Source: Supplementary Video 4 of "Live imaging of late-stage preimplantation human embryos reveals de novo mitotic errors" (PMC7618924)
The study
The authors put mRNA for a fluorescent chromosome label into mouse and human embryos by electroporation, film them by light-sheet microscopy and follow individual nuclei and cell divisions before the stage of implantation.

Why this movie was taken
It gives examples of chosen cells in cultured blastocysts, mouse (about 3.25 to 4 days after fertilization) and human (about 5 to 7 days). H2B-mCherry, a histone fusion, marks nuclear DNA and is shown in grey; brightness follows the amount and compaction of labelled chromatin. Labelling is mosaic, so unlabelled cells are not seen, and there is no membrane marker. Text cards introduce the clips and name the species; the clips are probably shown one after another. Red and green arrows mark two groups of cells to be compared. Stacks were taken every 15 min with 2 µm between planes. A clock shows hh:mm and may restart with each clip. The length of the scale bar is not stated for the movie.

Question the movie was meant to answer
What do the chromosomes of the marked cells do over time, and do the cells marked in the two colours behave alike?

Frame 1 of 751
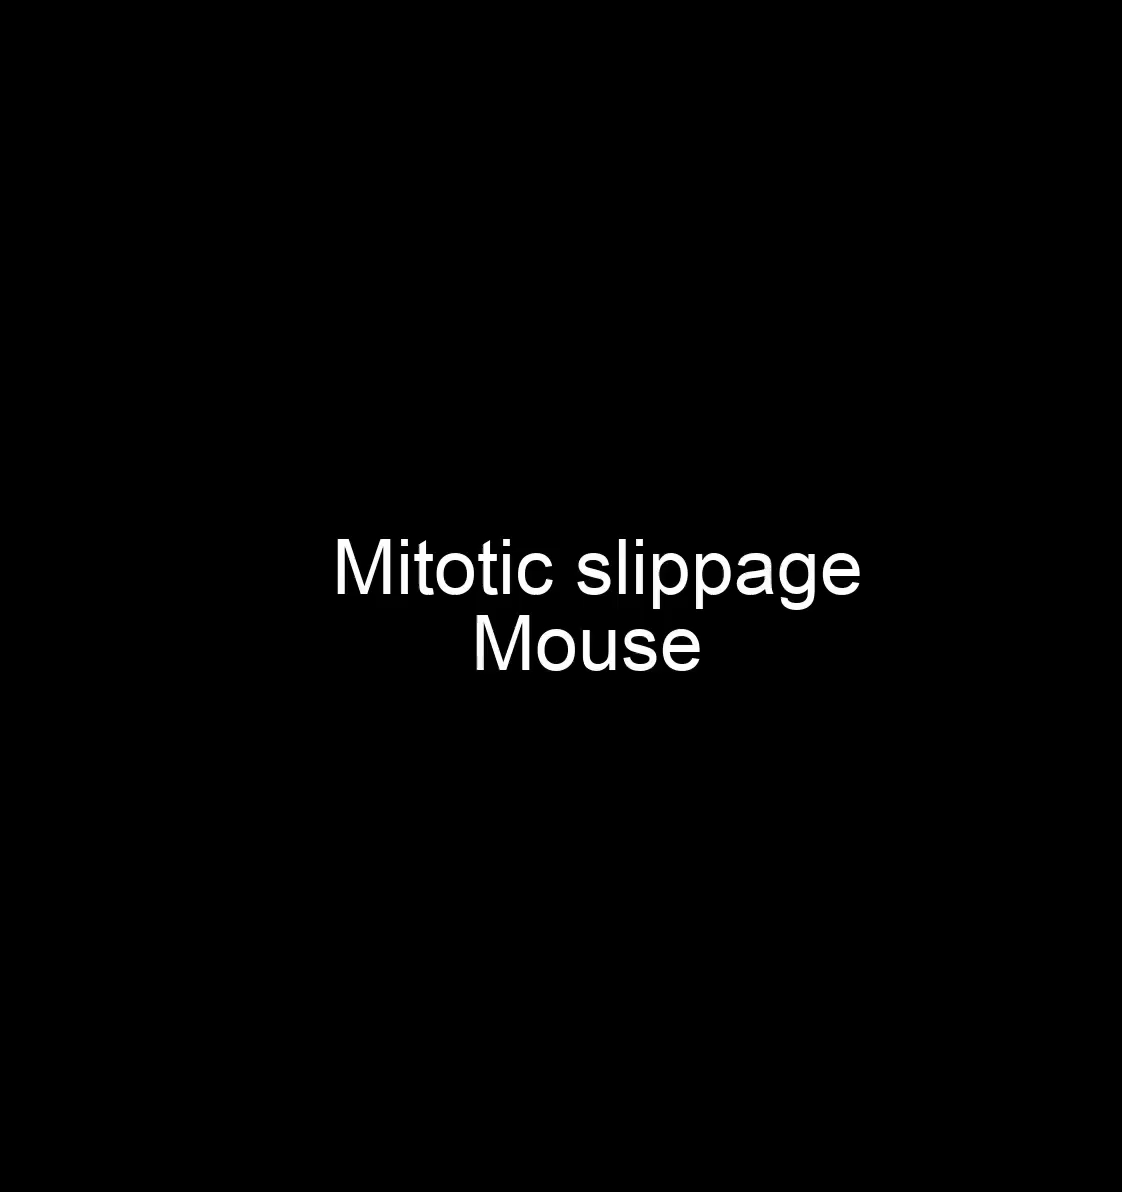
The system is the mouse blastocyst just before implantation: an outer epithelium, the trophectoderm, surrounds a fluid cavity and an inner cell mass, and both tissues are still dividing. In a normal mitosis, the chromosomes condense and attach to the spindle, while the spindle assembly checkpoint holds back the APC/C until every kinetochore is attached. The APC/C then destroys securin and cyclin B, so sister chromatids separate and two daughter nuclei re-form.

The opening card names mitotic slippage in mouse, a failure of that sequence. From work in other cells, slippage occurs when cyclin B drains away while the checkpoint is still active, so the cell leaves mitosis without anaphase and its replicated chromosomes decondense together, usually as one tetraploid or irregular, fragmented nucleus. H2B-mCherry should reveal this as chromatin that compacts and brightens, never splits into two sets, then spreads out again. An ordinary division should instead give two separating chromatin masses, although at 15 min per stack a brief anaphase could fall between time points. Without a membrane marker, failed cytokinesis would have to be inferred from the nuclei.

No embryo is shown yet, so the card tells us the authors' interpretation but nothing about the cells' present state, or whether the two marked groups differ.

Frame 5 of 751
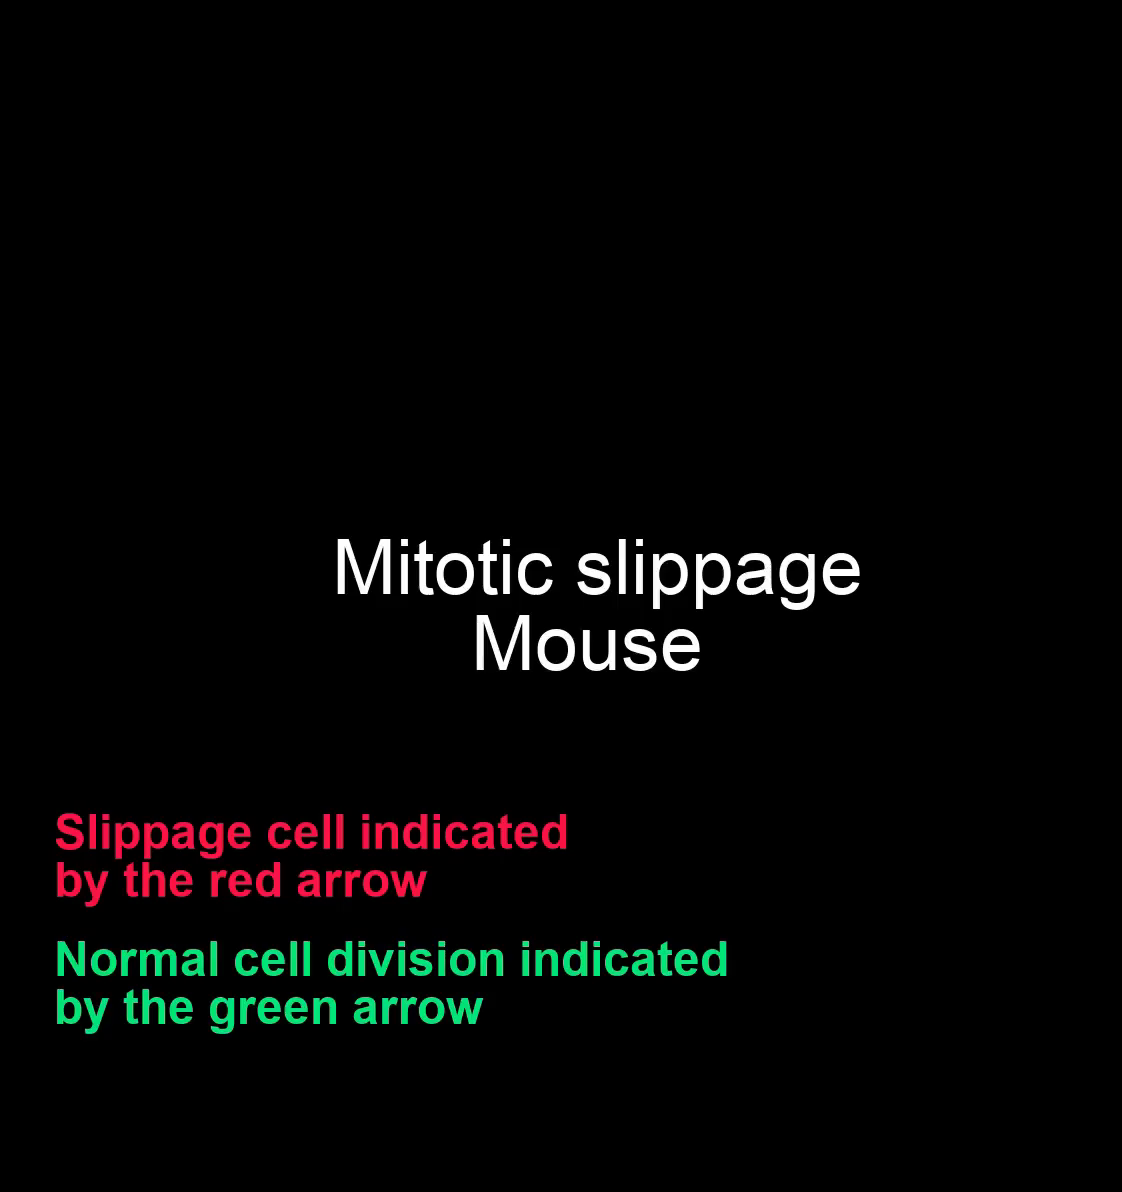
No embryo is in view yet, so the cells' behaviour is still unknown; the card now adds only the comparison, assigning mitotic slippage to the red-arrow cell and normal division to the green-arrow cell.

That pairing makes a useful internal control. If a neighbour in the same blastocyst condenses its chromosomes, separates them into two sets and re-forms two nuclei, then culture conditions, light exposure and the H2B-mCherry label itself cannot be blocking anaphase throughout the embryo. A failure in the other cell would then more probably be local, for instance kinetochores that never attach properly, a defective spindle, or cyclin B lost too early, although uneven mRNA dose or light damage in that one cell would remain possible. H2B-mCherry reports only the chromatin outcome, so it cannot tell these causes apart. The labels are the authors' classification, to be tested against the nuclei.

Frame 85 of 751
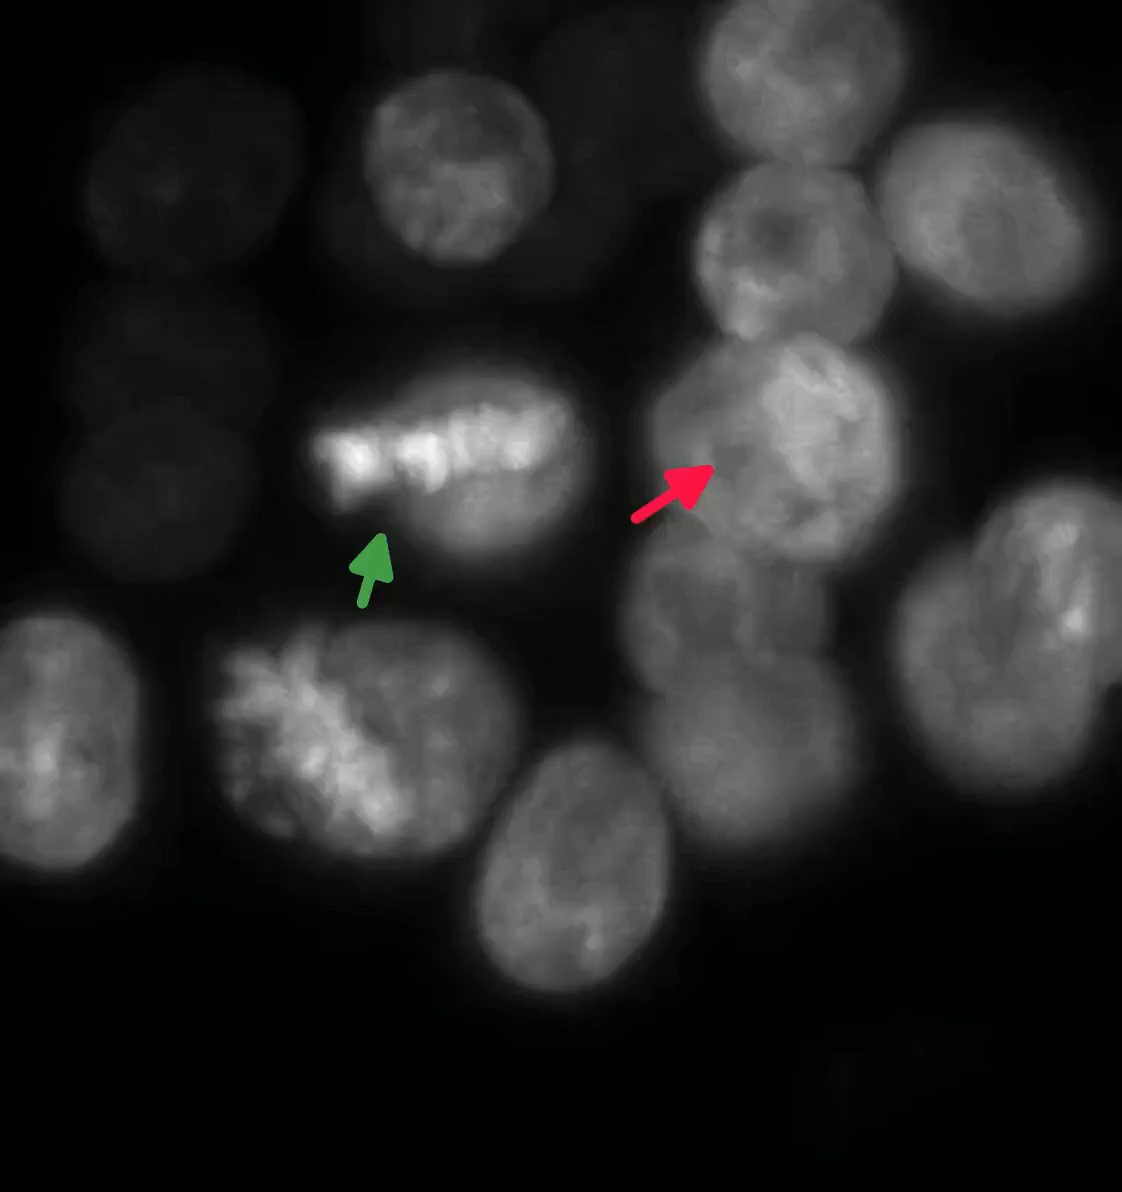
The green-marked cell has reached metaphase or is very close to it: its H2B-mCherry chromatin is compacted into a bright, narrow bar, as expected of a plate seen edge-on. Spindle microtubules are probably pulling sister kinetochores toward opposite poles and holding the chromosomes at the equator, while cohesin still joins the sisters. The paler round nucleus behind the bar is probably a neighbour at another depth, since a metaphase cell has no intact nucleus.

An unmarked cell below is also in mitosis, with a broader, ragged band that suggests prometaphase or a tilted plate. Most other labelled nuclei are smooth and rounded, in interphase, so divisions here are not synchronous.

The red-marked cell is harder to stage. Its chromatin includes a brighter, broad patch without a sharp plate, which could be condensed chromosomes seen obliquely, decondensing chromatin, or overlapping nuclei. Neither anaphase nor slippage can be judged yet, because the embryo's preceding history is not shown.

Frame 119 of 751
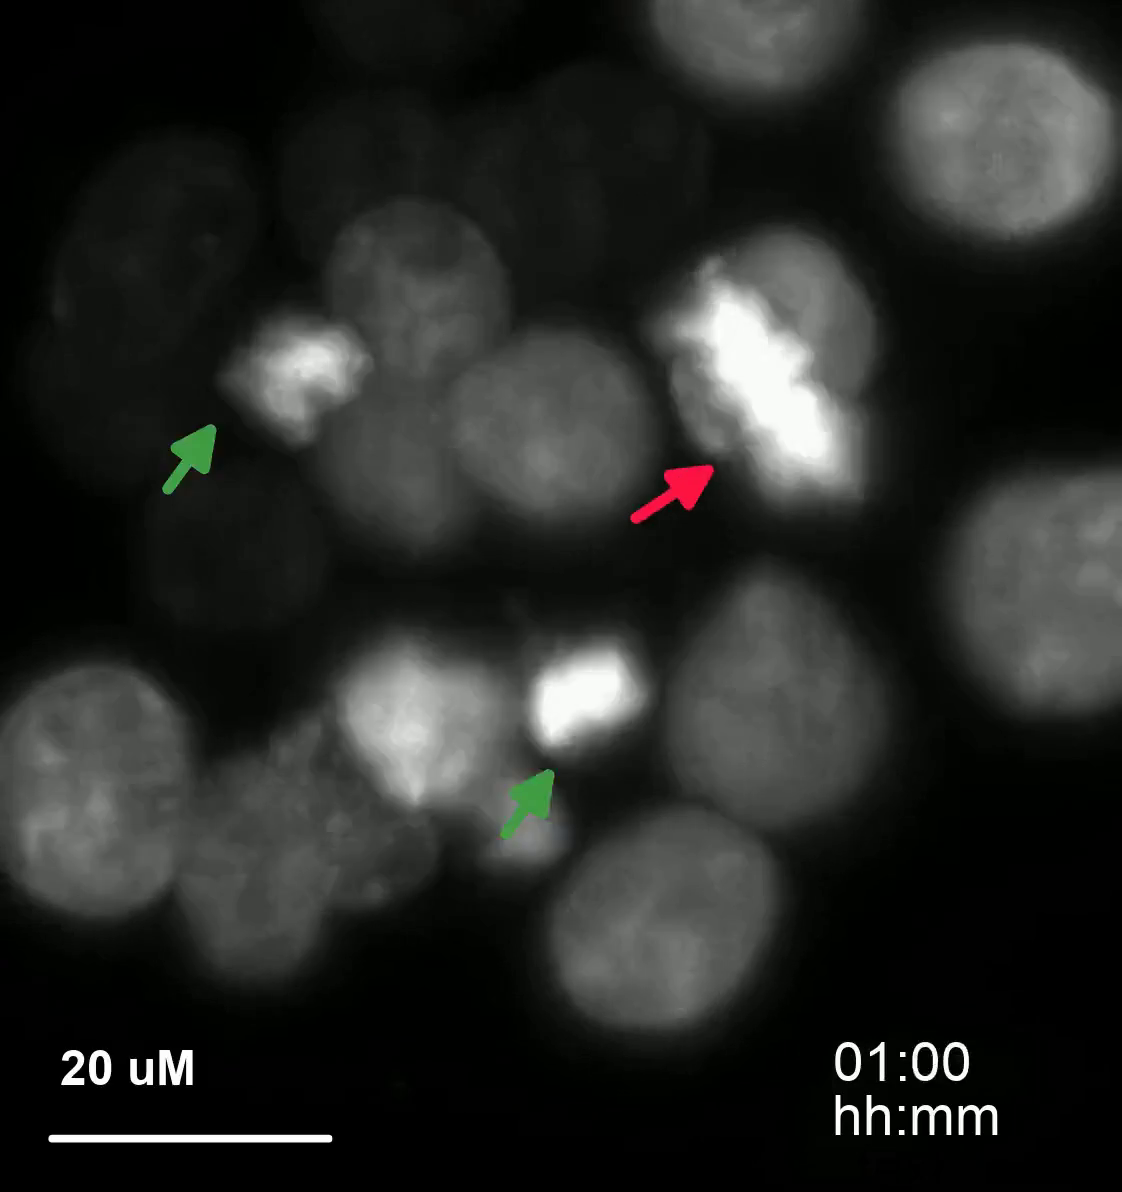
The green-marked cell has gone through anaphase while the red-marked cell holds its chromosomes in one mass. The green plate lasts until about 00:45, then by 01:00 two compact H2B-mCherry masses lie about 30 µm apart, roughly along the axis perpendicular to the former plate. Its checkpoint was therefore probably satisfied, with separase cutting cohesin and the elongating spindle driving the sisters apart within one gap between stacks. The masses are still condensed, so nuclei have not re-formed, and cytokinesis cannot be seen.

The red-marked chromatin brightens sharply by 00:00, stays irregular and bent, then draws into a thick, plate-like band by 01:00. The broad patch in my last note was therefore probably chromatin condensing at mitotic entry rather than decondensing. Kinetochores are probably attaching and the chromosomes congressing. Because this cell entered mitosis after its neighbour, being undivided at one hour is not yet evidence of arrest.

The unmarked mitotic cell below probably divides too: its ragged band gives way by 00:15 to one compact mass off to the side, and no condensed chromatin is left there at 00:30. Only one sister set is seen. A different cell close by, in interphase at 00:30, has condensed by 01:00.

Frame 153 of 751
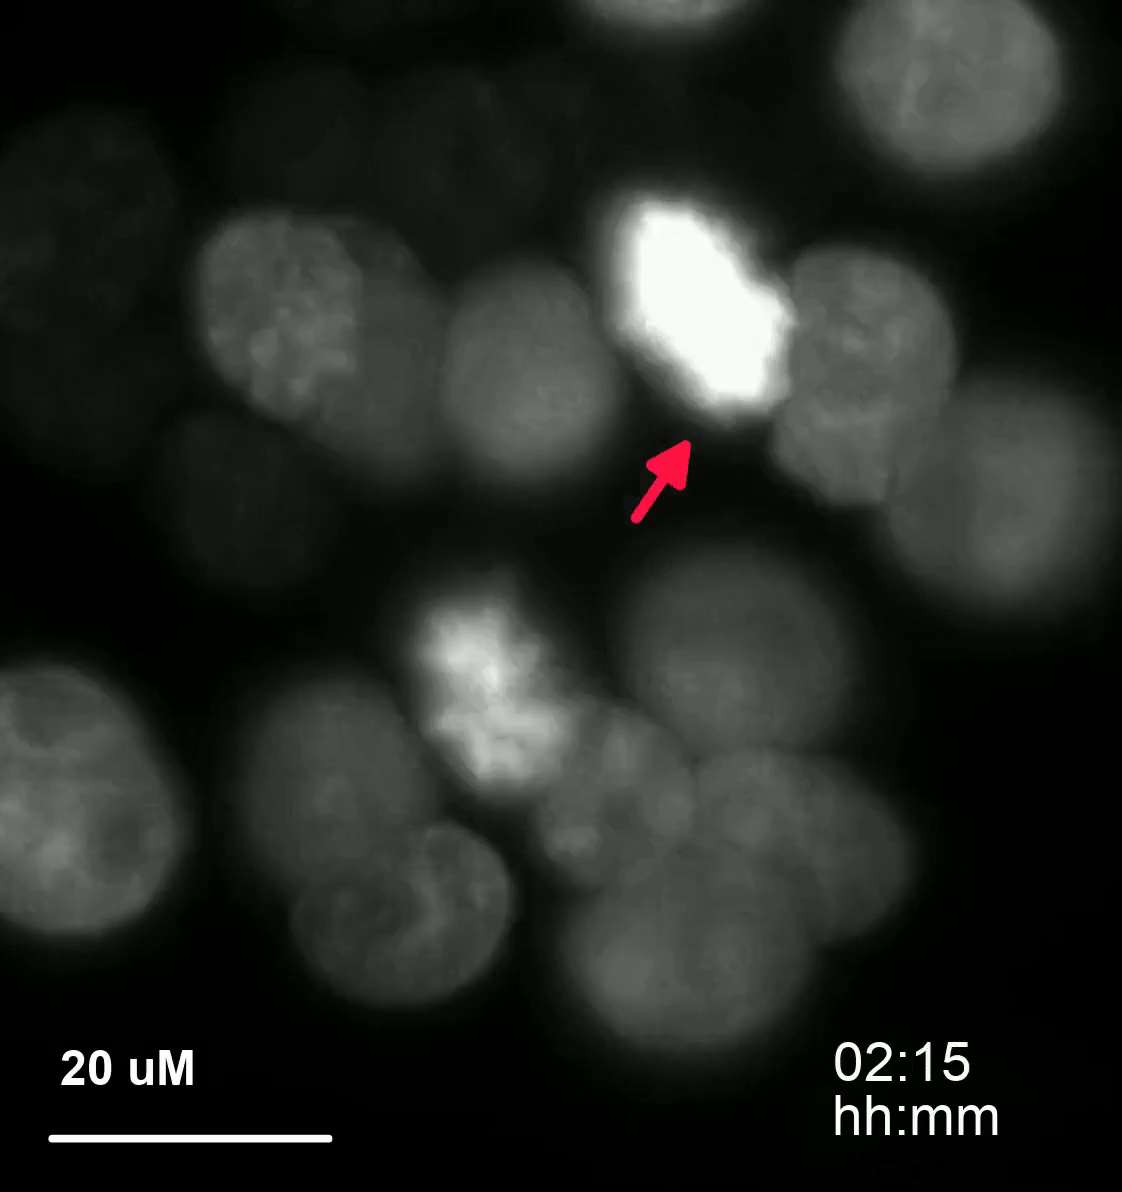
The red-marked cell is now held in mitosis while its neighbour has already returned to interphase. The green-marked sisters decondense by 01:15 and form two rounded, paler nuclei by 01:30, as expected once Cdk1 activity falls and nuclear envelopes re-form, completing nuclear division.

The red-marked chromatin stays intensely compacted from 00:00 to 02:15, with no anaphase. Its plate-like band becomes shorter and thicker, which could mean tilting, further compaction or loss of tight alignment; saturation hides individual chromosomes. Cyclin B–Cdk1 is probably still high, perhaps because unattached kinetochores keep the checkpoint active. This is prolonged mitosis, not yet slippage, since nothing has decondensed. The pale nucleus beside it moves clear, so it belongs to a neighbour.

The second unmarked cell below, which condensed between 00:30 and 01:00, is also ragged and undivided. It has been in mitosis for only about an hour and a quarter, so it does not yet show that delay is shared, and a fault local to the red-marked cell remains the simpler reading.

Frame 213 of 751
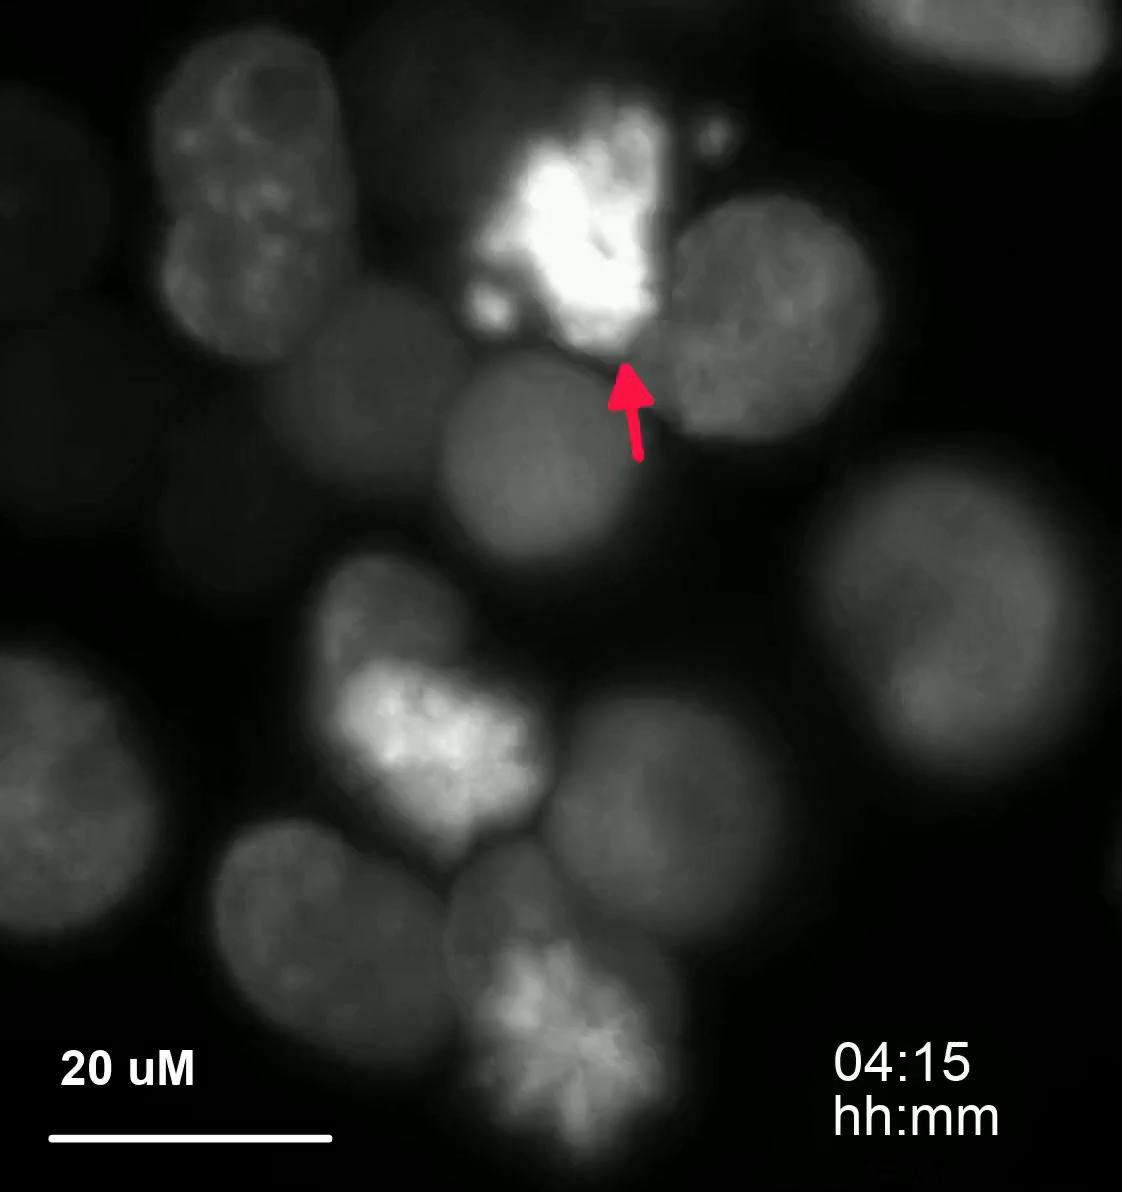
The red-marked cell is still in mitosis after more than four hours, but it is losing the alignment of its chromosomes. Its thick plate holds until about 02:30, then loosens: chromatin spreads off one face by 03:15, and by 04:00 two small H2B-mCherry bodies lie apart from the main mass, about 20 µm from each other on opposite sides of the former plate. These are too small to be sister sets, so this is not a normal anaphase. They are probably chromosomes or chromatids stranded near the spindle poles. Cohesion fatigue, in which sustained spindle pulling separates sisters during long arrests in other cells, would fit; failing attachments or chromatin fragmentation are alternatives. The chromatin remains condensed, so slippage has not yet occurred.

The unmarked cell below is also still undivided, strengthening the case that delay is not unique. Another neighbour condenses by 04:00 and shows a rosette with radiating arms at 04:15, typical of prometaphase or an end-on plate, so mitotic entry continues in this embryo.

